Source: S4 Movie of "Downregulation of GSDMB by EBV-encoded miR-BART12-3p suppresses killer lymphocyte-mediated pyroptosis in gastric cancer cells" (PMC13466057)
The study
The authors co-culture human gastric cancer cell lines, with or without Epstein-Barr virus (EBV), with killer lymphocytes, and ask whether and how the cancer cells die, judging the type of death partly by cell shape in live imaging.

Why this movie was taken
It is part of the basic comparison of EBV-negative and EBV-positive lines. It shows SNU719, a patient-derived, naturally EBV-positive gastric cancer line, with no transfection or inhibitor mentioned, together with NK-92MI cells, a human natural killer cell line. The cancer cells were pre-stained with calcein AM (green, a dye held inside cells whose membrane is intact); NK cells are not stained and appear only in the grey transmitted-light image. Labels with arrows mark SNU719 and NK. NK cells were added at 4 per cancer cell. Single panel, green over grey. The methods give one image every 5 min; the printed clock runs from about 0 to 7 h. Scale bar 25 µm.

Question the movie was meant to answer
What happens to SNU719 cells in the presence of NK cells, when, and with what changes in shape and green signal?

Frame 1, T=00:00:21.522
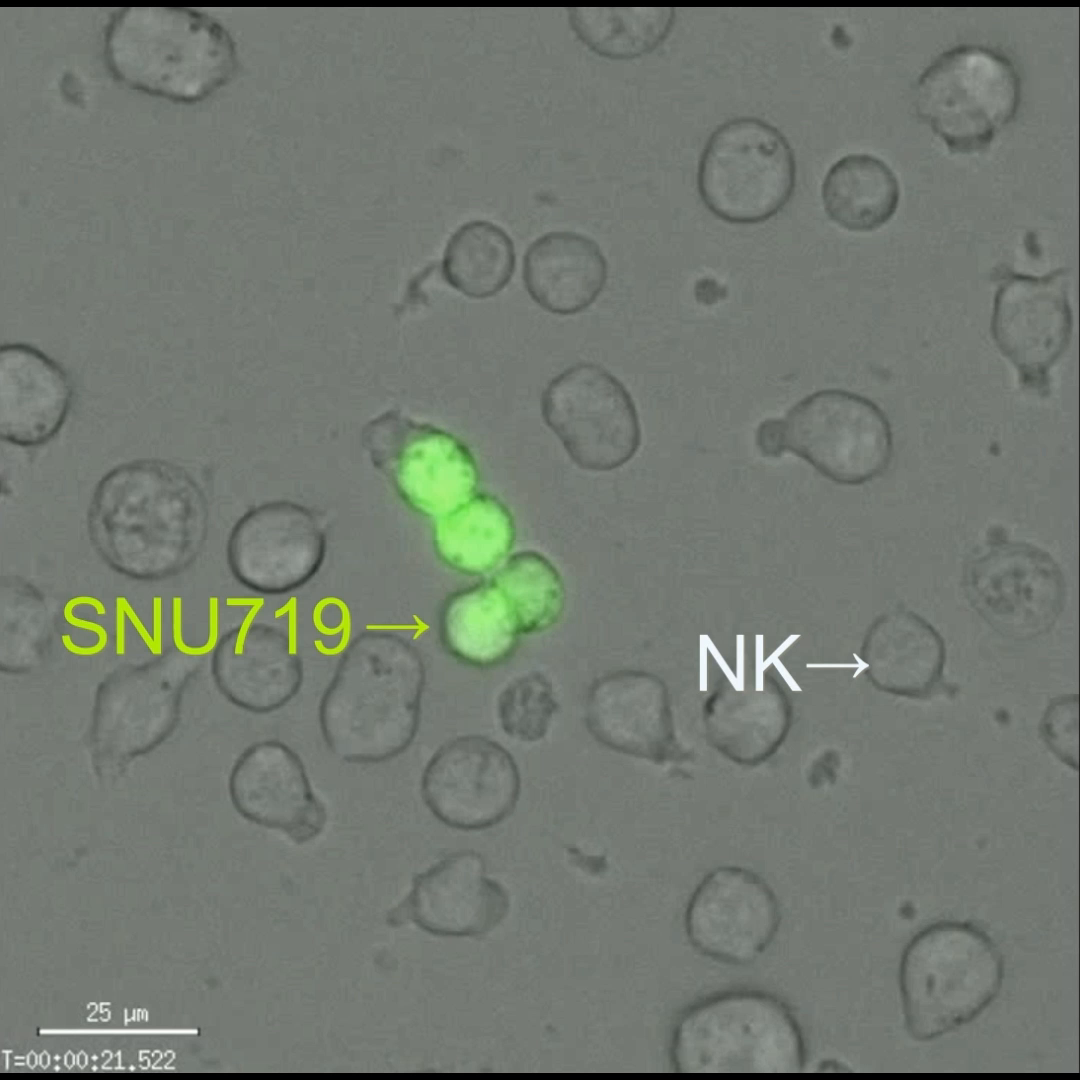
Four SNU719 gastric cancer cells, carrying latent EBV, sit in a short chain among NK-92MI killer cells, and all four still have intact membranes. Each retains calcein, a small dye that living cells trap after their esterases cleave it, and each is round, smooth-edged and about 12 µm across, without blebs or swelling. One is dimmer than its neighbours, perhaps from uneven loading. Their roundness probably reflects recent detachment, since epithelial cancer cells normally spread when attached.

The unstained NK cells outnumber them locally by more than the nominal 4:1. Many are polarised, with a tapered tail or knob typical of crawling lymphocytes; others are round, and a few look granular and may be unhealthy. Most are not touching a target. A small unstained, ruffled body abuts the uppermost cancer cell, but I cannot tell whether it is an NK cell, a protrusion or debris.

From other work, NK cells form a synapse with a target and release perforin and granzymes, or engage death receptors. The experiment asks which death follows. Apoptosis would typically shrink and bleb the cell, with calcein kept at first; lytic death, such as pyroptosis or necroptosis, would swell it, often with large balloons, and release calcein as the membrane ruptures.

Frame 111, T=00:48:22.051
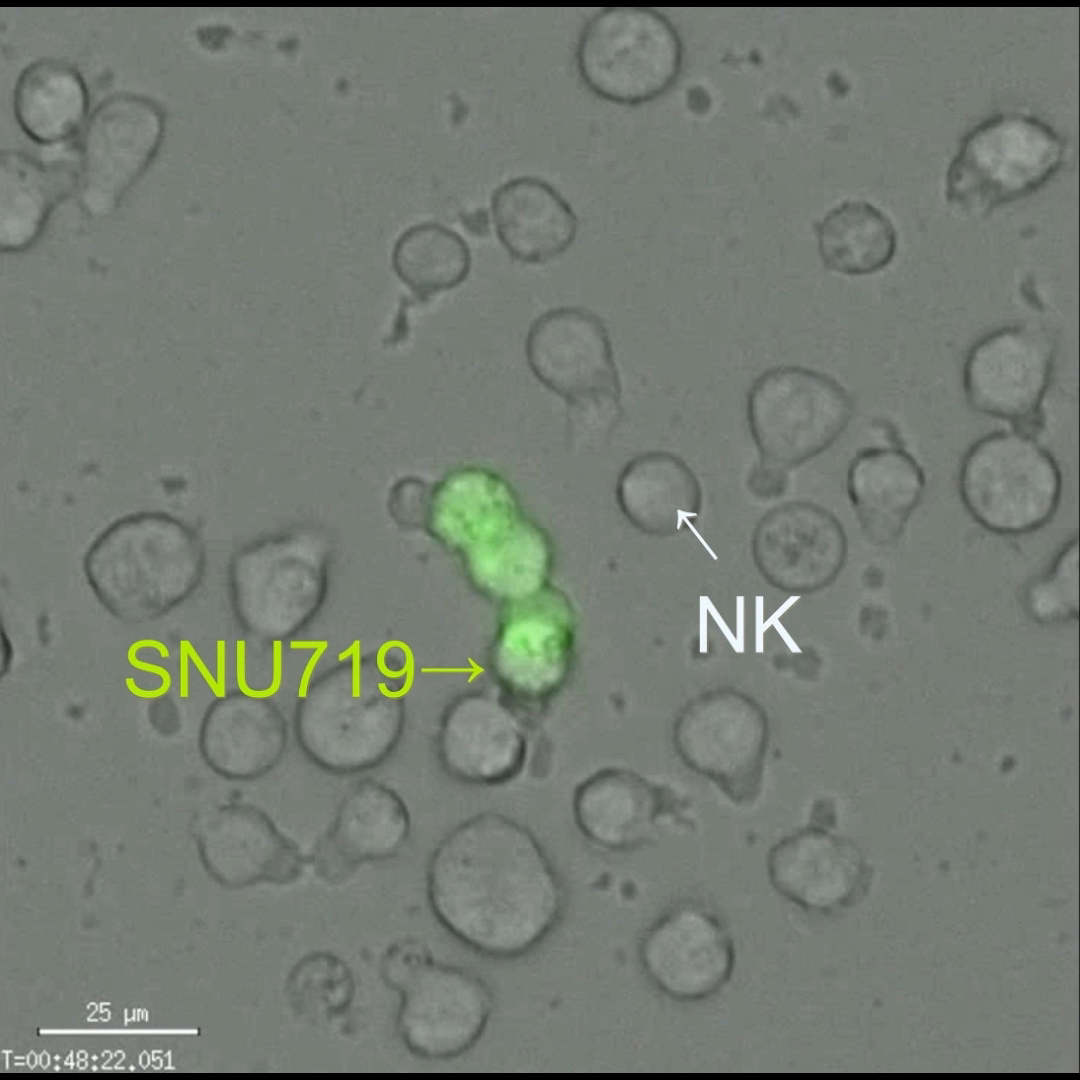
All four SNU719 cells are still alive in the sense calcein reports: after 48 minutes among NK cells, their membranes still hold the dye, and none has blebbed, shrunk or ballooned. The chain has tightened, with neighbours pressed together and the lower two now overlapping, probably through cell-cell adhesion. Calcein has dimmed slowly in all the cells and looks more mottled; bleaching, dye export or slight focus change could explain this, whereas rupture would empty one cell abruptly.

The NK cells are active, crawling and switching between round and tailed shapes, yet contact is sparse. A small granular, unstained body reached the lowest cancer cell within about 8 minutes and stayed against it; it may be an unhealthy NK cell or debris. A healthier-looking NK cell now lies at that same end, but I cannot confirm a synapse. The ruffled body on the uppermost cell has rounded to a small sphere without calcein, which argues against an open protrusion of that cell.

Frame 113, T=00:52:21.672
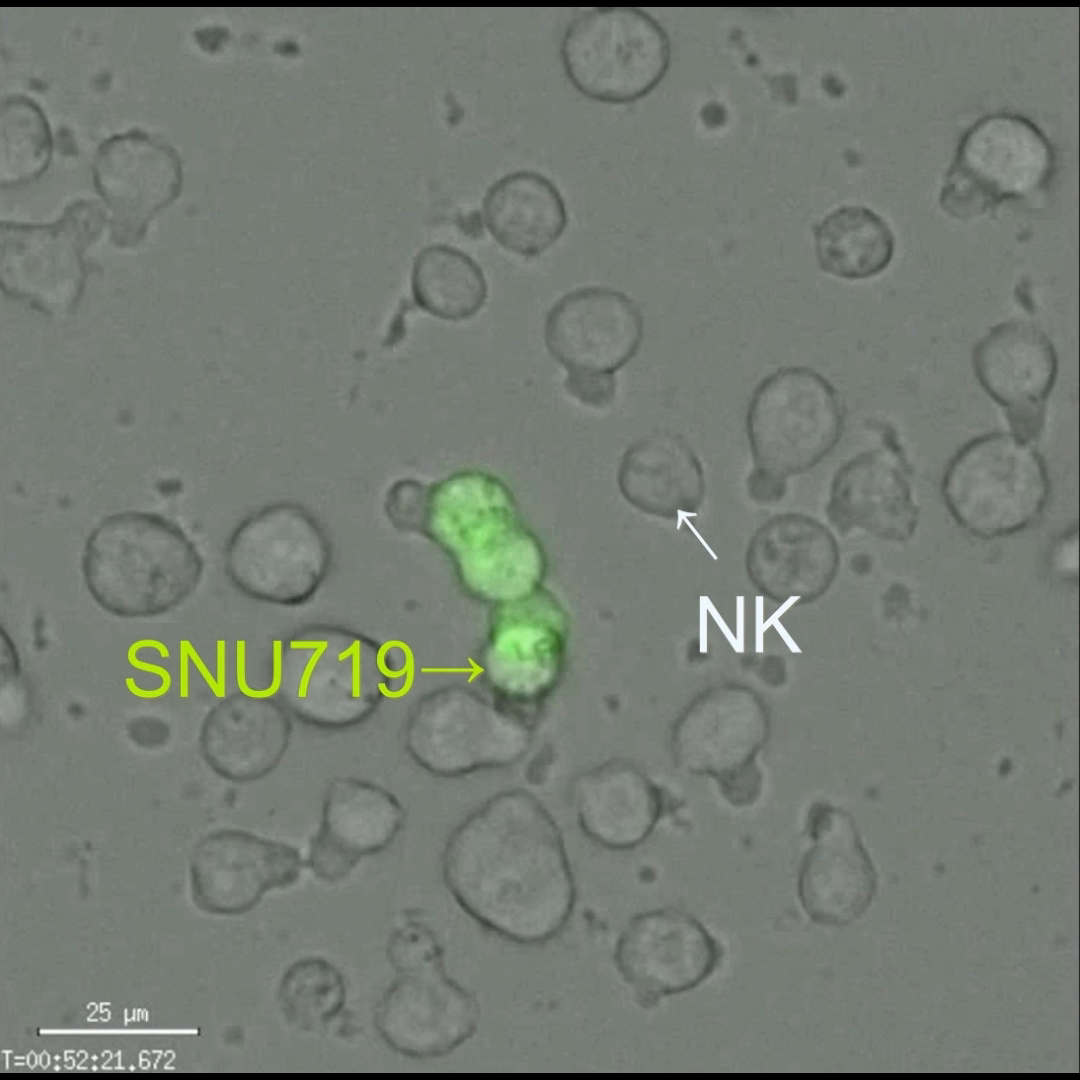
The NK cell at the lowest SNU719 cell has polarised within four minutes, but no killing follows yet. It was round and now has a bulky body and a blunt, narrower lobe beside the granular material at the cancer cell's base. The lobe end has stayed nearly in place while the body has extended away from the target. This looks more like a crawling lymphocyte held by its rear than one spreading onto a target, though a probing protrusion remains possible. NK cells remodel their actomyosin cortex this way when they migrate. The granular material still lies between the two cells, so a direct synapse remains unproven.

All four SNU719 cells keep their calcein and rounded outlines, with no new bleb, shrinkage or balloon. The lowest cell's paler underside was already present, so it is not a fresh leak. Other NK cells round up or form tails without touching a cancer cell, so their shape changes reflect general motility, not target recognition.

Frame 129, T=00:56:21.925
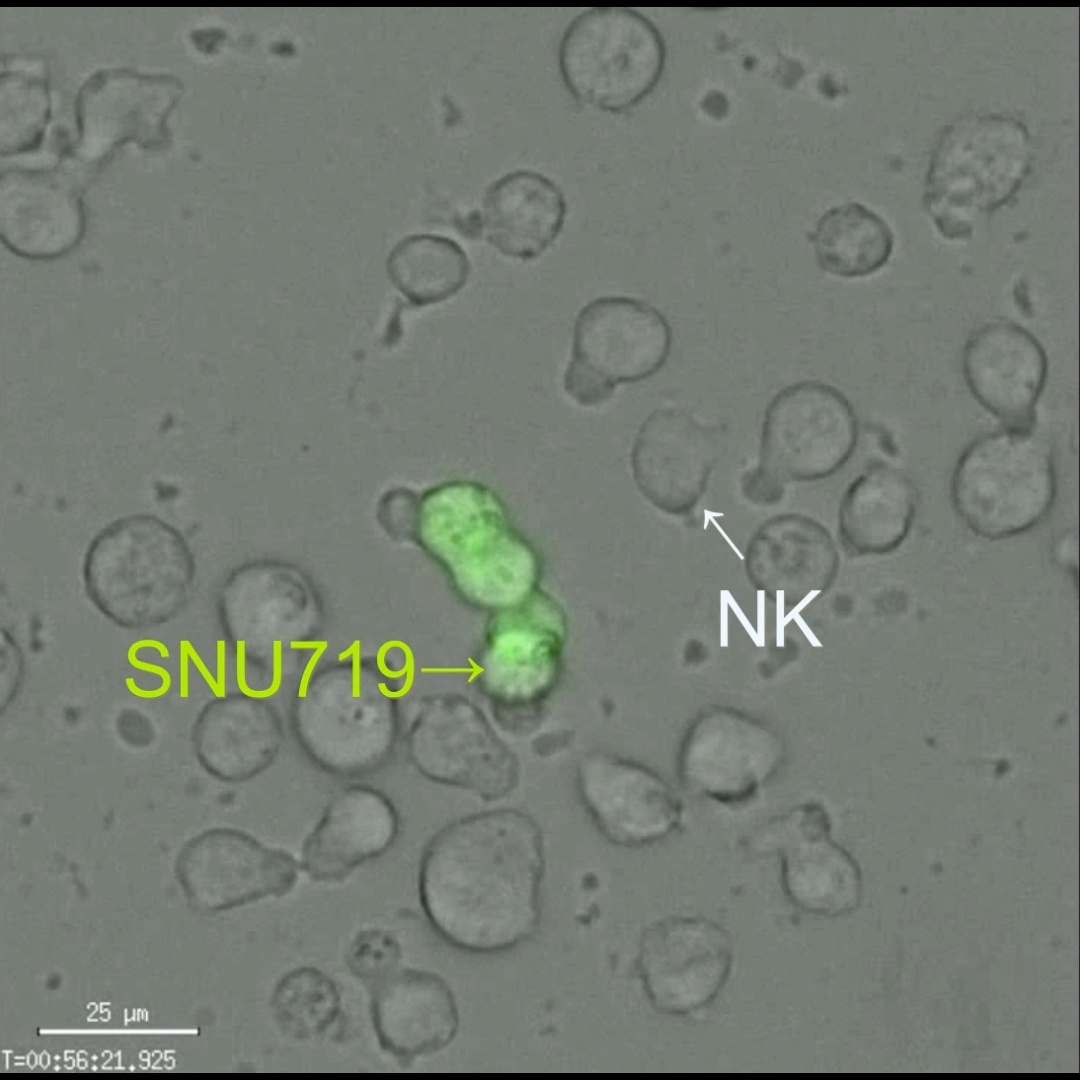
The NK cell at the lowest SNU719 cell has let go without any visible damage to its neighbour, so this looks like a brief encounter rather than a lasting killing synapse. Its narrow lobe has swung several micrometres away from the cancer cell, opening a gap, while its body has barely moved and its outline has become more irregular. This weakens my earlier idea of a crawling cell anchored by its rear; a mobile, probing lobe now fits at least as well. The granular material remains as a small cap on the cancer cell, so it adheres there independently of that NK cell; it could be debris or part of another cell.

All four SNU719 cells still hold calcein and keep their size, without blebs or balloons. Damage can lag behind contact, so a hit already delivered cannot be excluded. Elsewhere, NK cells round up, elongate or ruffle without a target, consistent with continuing cortical remodelling.

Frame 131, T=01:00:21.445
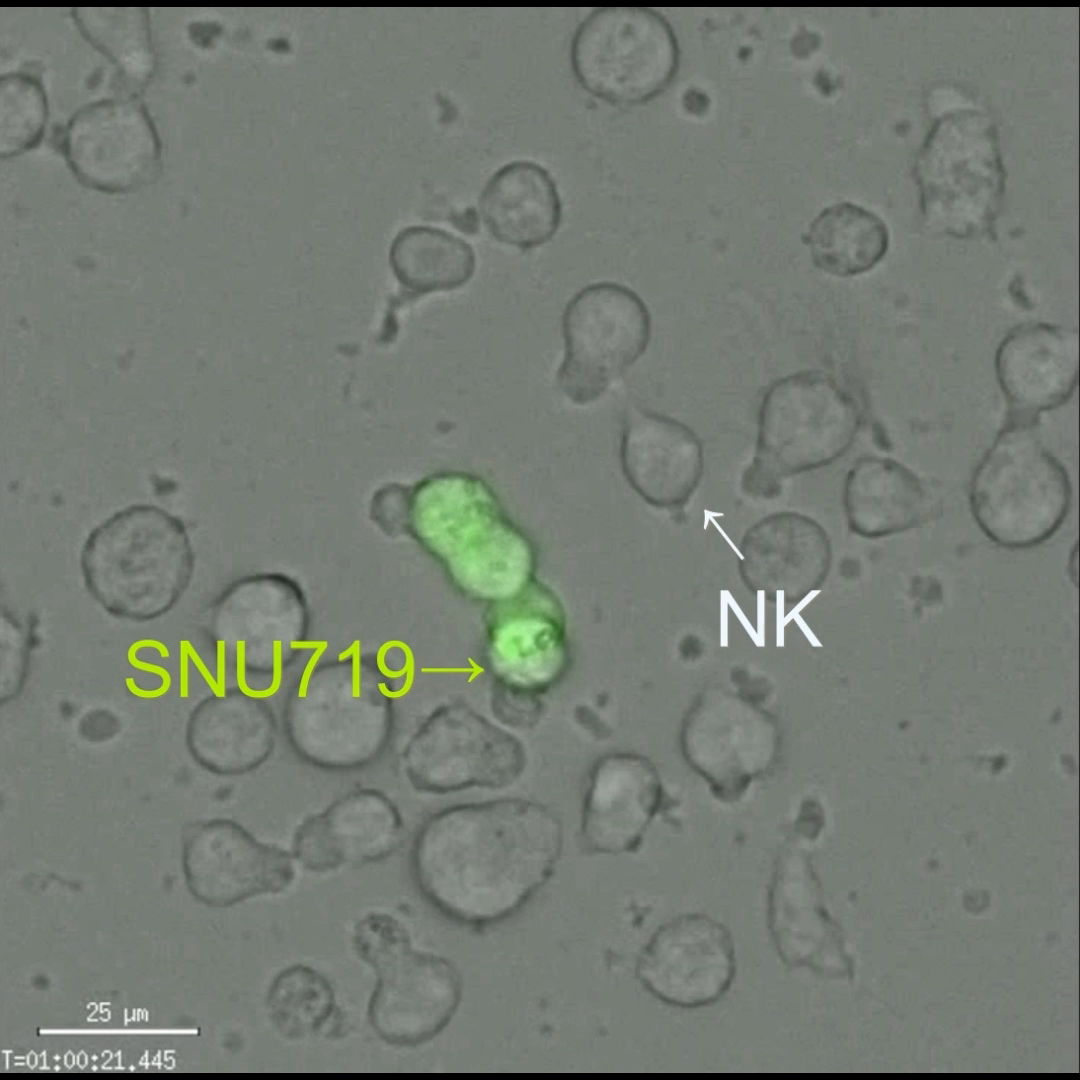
No killing is visible at one hour: all four SNU719 cells still hold calcein and remain joined in their chain, without a bleb, a balloon or clear shrinkage. The lowest cell keeps one or more small ring-like structures where it overlaps its neighbour. They have been there since about 0:40, when the two cells came to overlap, so they are not a new change; they could be vacuoles, or folds where two membranes lie over each other. With the outline intact and dye retained, they are not evidence of lysis.

The irregular NK cell below has redirected its lobe sideways and still has not formed a broad contact, which supports a brief encounter. The cap remains attached to the cancer cell and now looks more like a small rounded body, perhaps a small cell or a fragment.

Elsewhere, one NK cell has stretched from a lobed shape into a long spindle within four minutes, and others have formed or lost points. Their actomyosin cortex is probably driving this motility, so the lack of killing does not reflect generally inert NK cells.

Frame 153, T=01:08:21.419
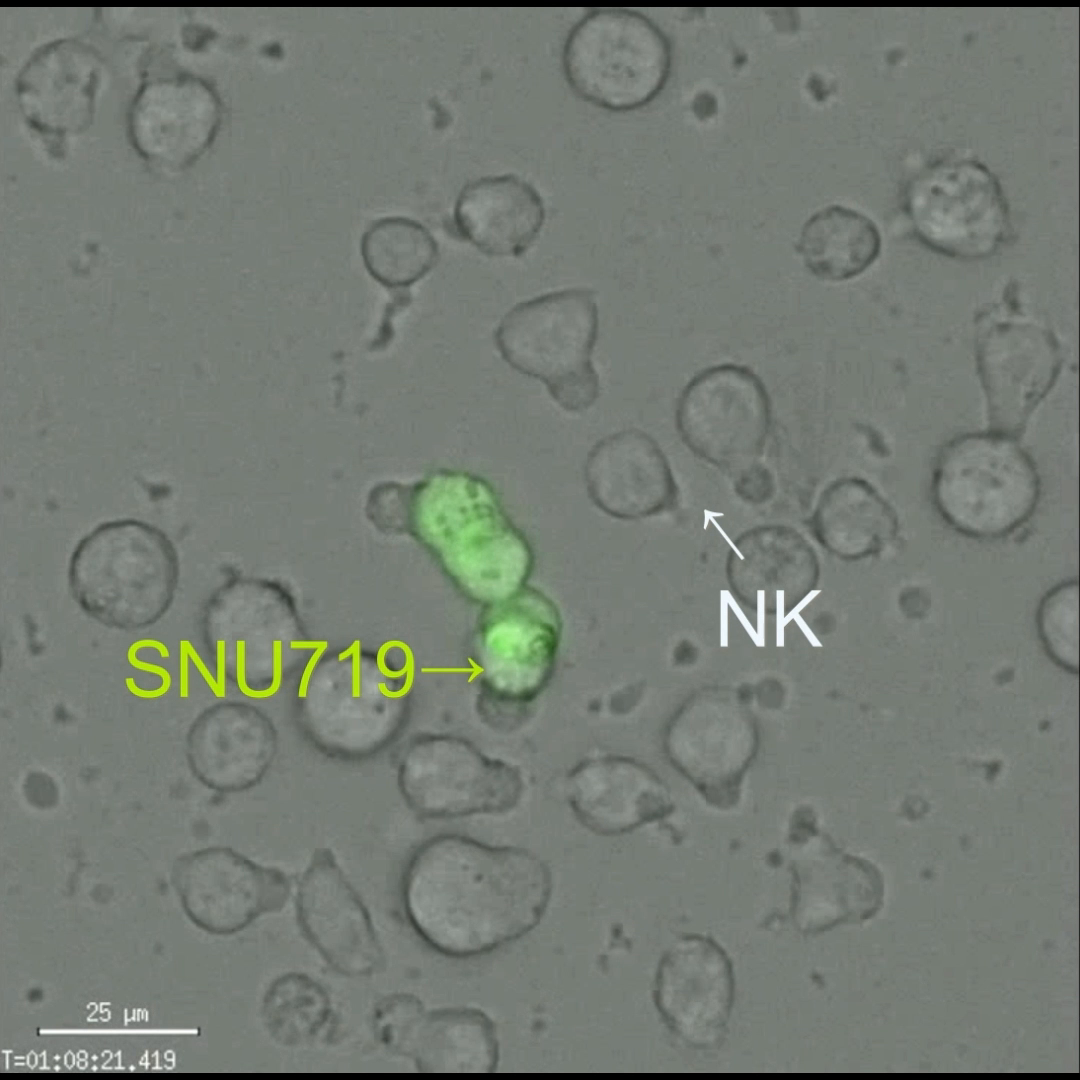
All four SNU719 cells remain intact at 68 minutes: each still holds calcein, and none has ballooned, blebbed or clearly shrunk. The lower two cells overlap more deeply, probably through adhesion or one rolling over the other. The ring-like structures there persist beside a dark curved edge, which favours lasting vacuoles or a stable membrane fold over a passing focus effect. Small dark spots are now clearer in the uppermost cell; they may be vesicles that exclude the dye, but similar spots were visible in the upper two cells from the first minutes, before any clear NK contact, so they are not a sign of death. The cap still adheres to the lowest cell.

The nearby NK cell has changed from an irregular outline to a smooth body with one blunt lobe, pointing alongside the cancer cell with a gap between them. The earlier spindle has shortened and become irregular, while another lobed cell has become a spindle. These reversible changes fit ongoing cortical remodelling during searching, with no lasting synapse visible yet.

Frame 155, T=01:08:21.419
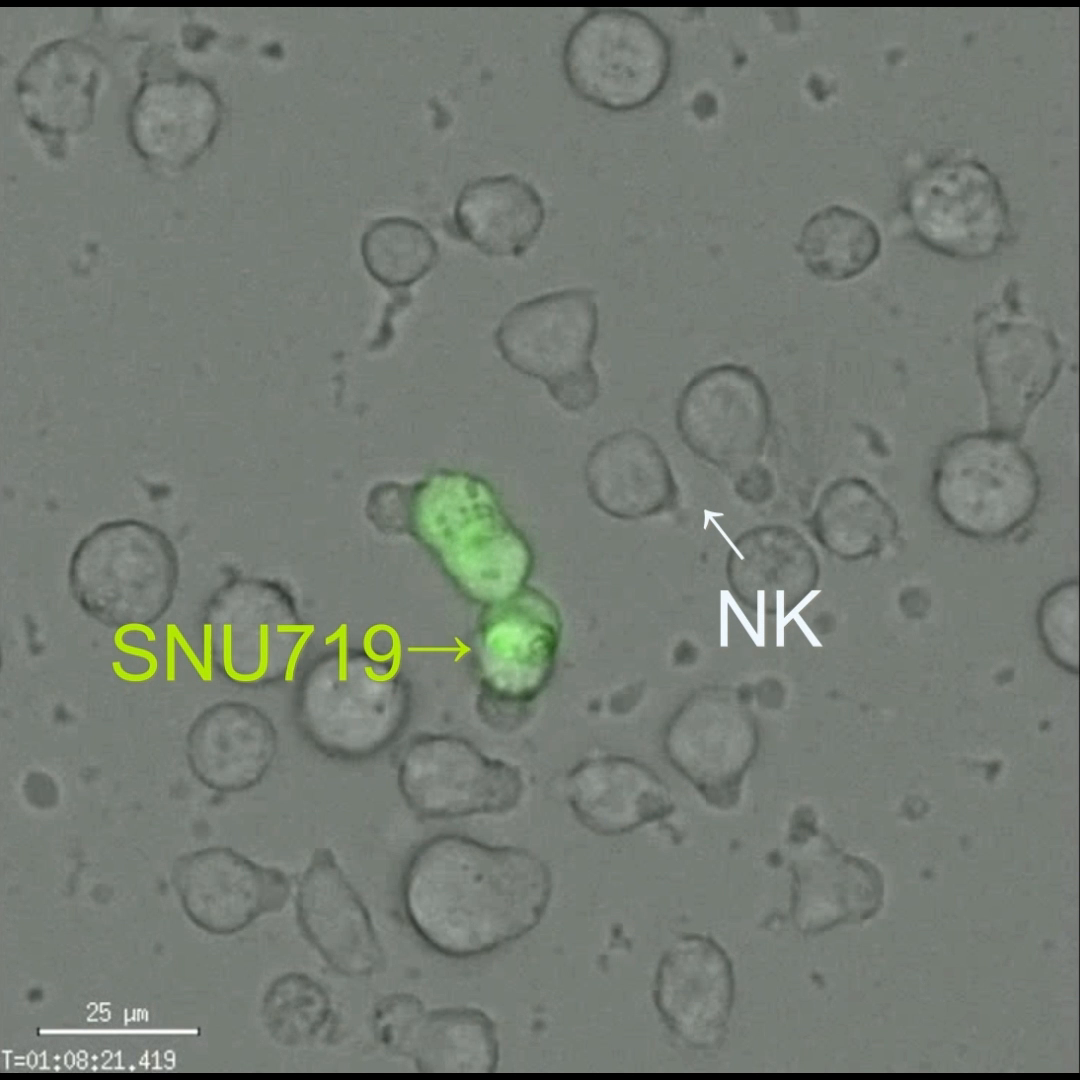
The cells show no change here because no biological time has passed: the clock still reads 68 minutes, and every cell, down to the dark spots in the uppermost SNU719 cell and the lobes of the NK cells, is identical. Only the SNU719 label has moved. This is the same exposure repeated, so it cannot count as further evidence that the cancer cells are resisting attack or that the NK cells have paused.

The state at 68 minutes therefore stands: all four SNU719 cells hold calcein behind intact membranes, and no NK cell has a broad, clear contact with them. The two small unstained bodies, one on each end of the chain, remain unidentified. Whether the SNU719 cells are resistant, not yet recognised, or already hit but slow to respond is still open.

